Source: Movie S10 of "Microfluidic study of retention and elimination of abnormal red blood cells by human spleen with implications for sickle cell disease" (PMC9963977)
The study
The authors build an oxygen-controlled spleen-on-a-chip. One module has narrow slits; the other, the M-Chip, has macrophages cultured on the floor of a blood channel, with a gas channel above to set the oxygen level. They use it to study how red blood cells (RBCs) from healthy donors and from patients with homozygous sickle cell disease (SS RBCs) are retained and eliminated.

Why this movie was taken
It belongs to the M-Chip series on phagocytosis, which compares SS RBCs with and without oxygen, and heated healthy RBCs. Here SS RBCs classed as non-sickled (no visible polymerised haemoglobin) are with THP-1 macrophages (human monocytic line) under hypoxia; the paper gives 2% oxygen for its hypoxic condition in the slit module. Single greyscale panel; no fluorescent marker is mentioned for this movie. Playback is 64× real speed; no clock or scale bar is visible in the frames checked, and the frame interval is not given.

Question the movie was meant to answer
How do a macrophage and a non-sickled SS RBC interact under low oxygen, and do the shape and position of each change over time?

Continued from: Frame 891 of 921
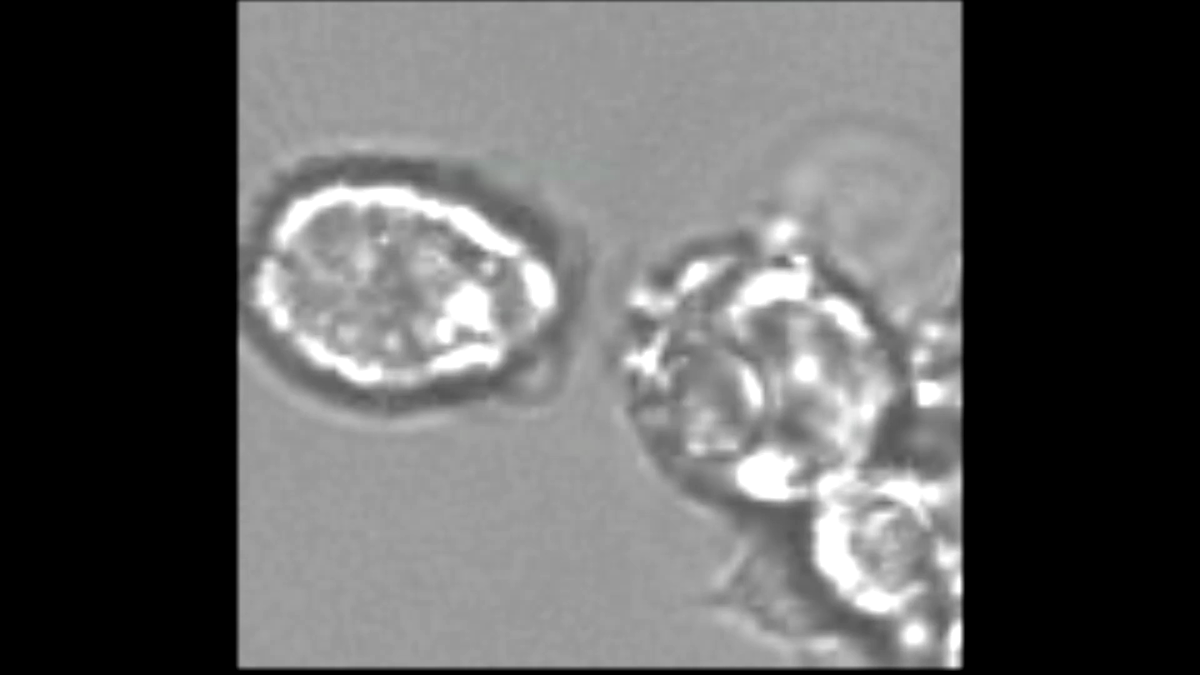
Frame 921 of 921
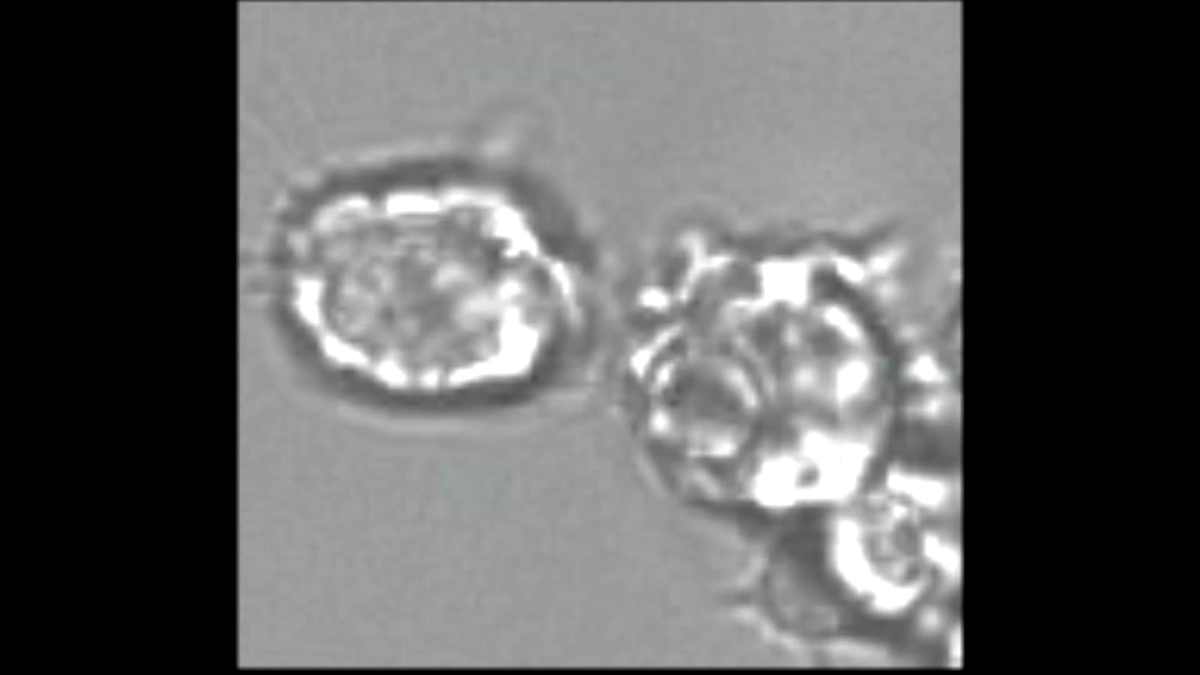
The fed macrophage ends the movie still ruffling and still holding its meal. The ringed disc above it sharpens into an arched sheet rooted on its upper knob, so it was a lamella rather than an out-of-focus cell. This sheet folds flat into a long, bright ridge, then shortens into a spiky tuft, as expected when actin support is lost and membrane is drawn in.

The isolated macrophage's clear cap becomes a thin, layered fold, favouring actin-driven spreading more than a simple bleb. The fold then largely collapses as the front blunts. Its rear advances about a third of a red-cell diameter, leaving fine lines that may be retraction fibres, so contraction probably continues.

The red cell remains round behind the front. Its rim and interior contrast fluctuate, but its interior ends about as dark as just after enclosure, so the paler phases in between do not show lasting haemoglobin loss. For this pair, hypoxia did not prevent capture, deformation and apparently complete engulfment of a non-sickled SS cell; transport inward and digestion were not shown.

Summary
In the spleen, macrophages grip and engulf abnormal red cells by coupling surface recognition to actin protrusion and actomyosin contraction. The frame interval is unknown, so times are frame numbers.

At frame 1, a smooth, biconcave red cell lies outside a granular macrophage, linked by a thin process. The macrophage sweeps membrane over its margin twice (around 93 and 123), then withdraws without it (169). They touch again (about 205), strands hold across the gap, and by 265 the red cell is pulled in to a point. It folds into a crescent (303), then a ball on a neck (319). Membrane probably closes over its far pole (349–359) as its contents flow through the neck into a second lobe inside the macrophage (351–371). A dark strip (401) then relaxes into a nearly round body just inside the front (517).

From 517 to 921 the macrophage shortens and rounds, carrying its meal with it. Ruffling ebbs and resumes, while an isolated macrophage moves close. The red cell stays round, and its interior pales and darkens again, so lasting breakdown is not shown. Recognition signals, actin and myosin are inferred, not labelled.

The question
This movie answers the question clearly for shape and position in one pair, but only partly for cause. Under hypoxia the macrophage captures, deforms and apparently fully engulfs the non-sickled SS cell. The red cell goes from a disc (1) through a point (265), a ball (319), two lobes (371) and a strip (401) to a rounded body (517–921), with no visible sickling. It moves from outside the macrophage to inside its front, then travels with it. The macrophage goes from probing and extended to shortened and rounded (573–921), still ruffling. Phagosome sealing and digestion are unproven. In the paper's oxygenated example (Movie S7), a non-sickled SS cell also folds, balls up, is squeezed and ends as a dark round body near the macrophage's edge, so this sequence does not need hypoxia. One pair of each cannot show whether oxygen changes its speed or success.

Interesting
1. The red cell is already about a third narrower, with no pale centre, at 319, before it is enclosed, and has nearly the same width at 517. A biconcave disc that becomes a sphere of equal volume shrinks about this much, so sphering seems likelier than swelling, perhaps because membrane is drawn into the neck. Moderately sure; tilt could mislead. Test with membrane dye and three-dimensional imaging, plus absorbance at haemoglobin's Soret band to follow its content.

2. The macrophage overlaps the red cell twice and withdraws (93–169) before pulling it in (241–265). Capture may need enough bonds to accumulate, or a change in the red cell's surface. Sure of the sequence, unsure of the cause. Test with live annexin V, CD47 or opsonin blocking, and many pairs.

3. The phagosome stays near the front through 921, its position changing mainly because the macrophage shortens. In Movie S7 it also stays near the edge with oxygen, so slow transport need not be due to hypoxia; this rounded cell may also leave little distance to travel. Low confidence. Test with microtubule and lysosome markers, pH-sensitive red-cell dye, and both oxygen levels.

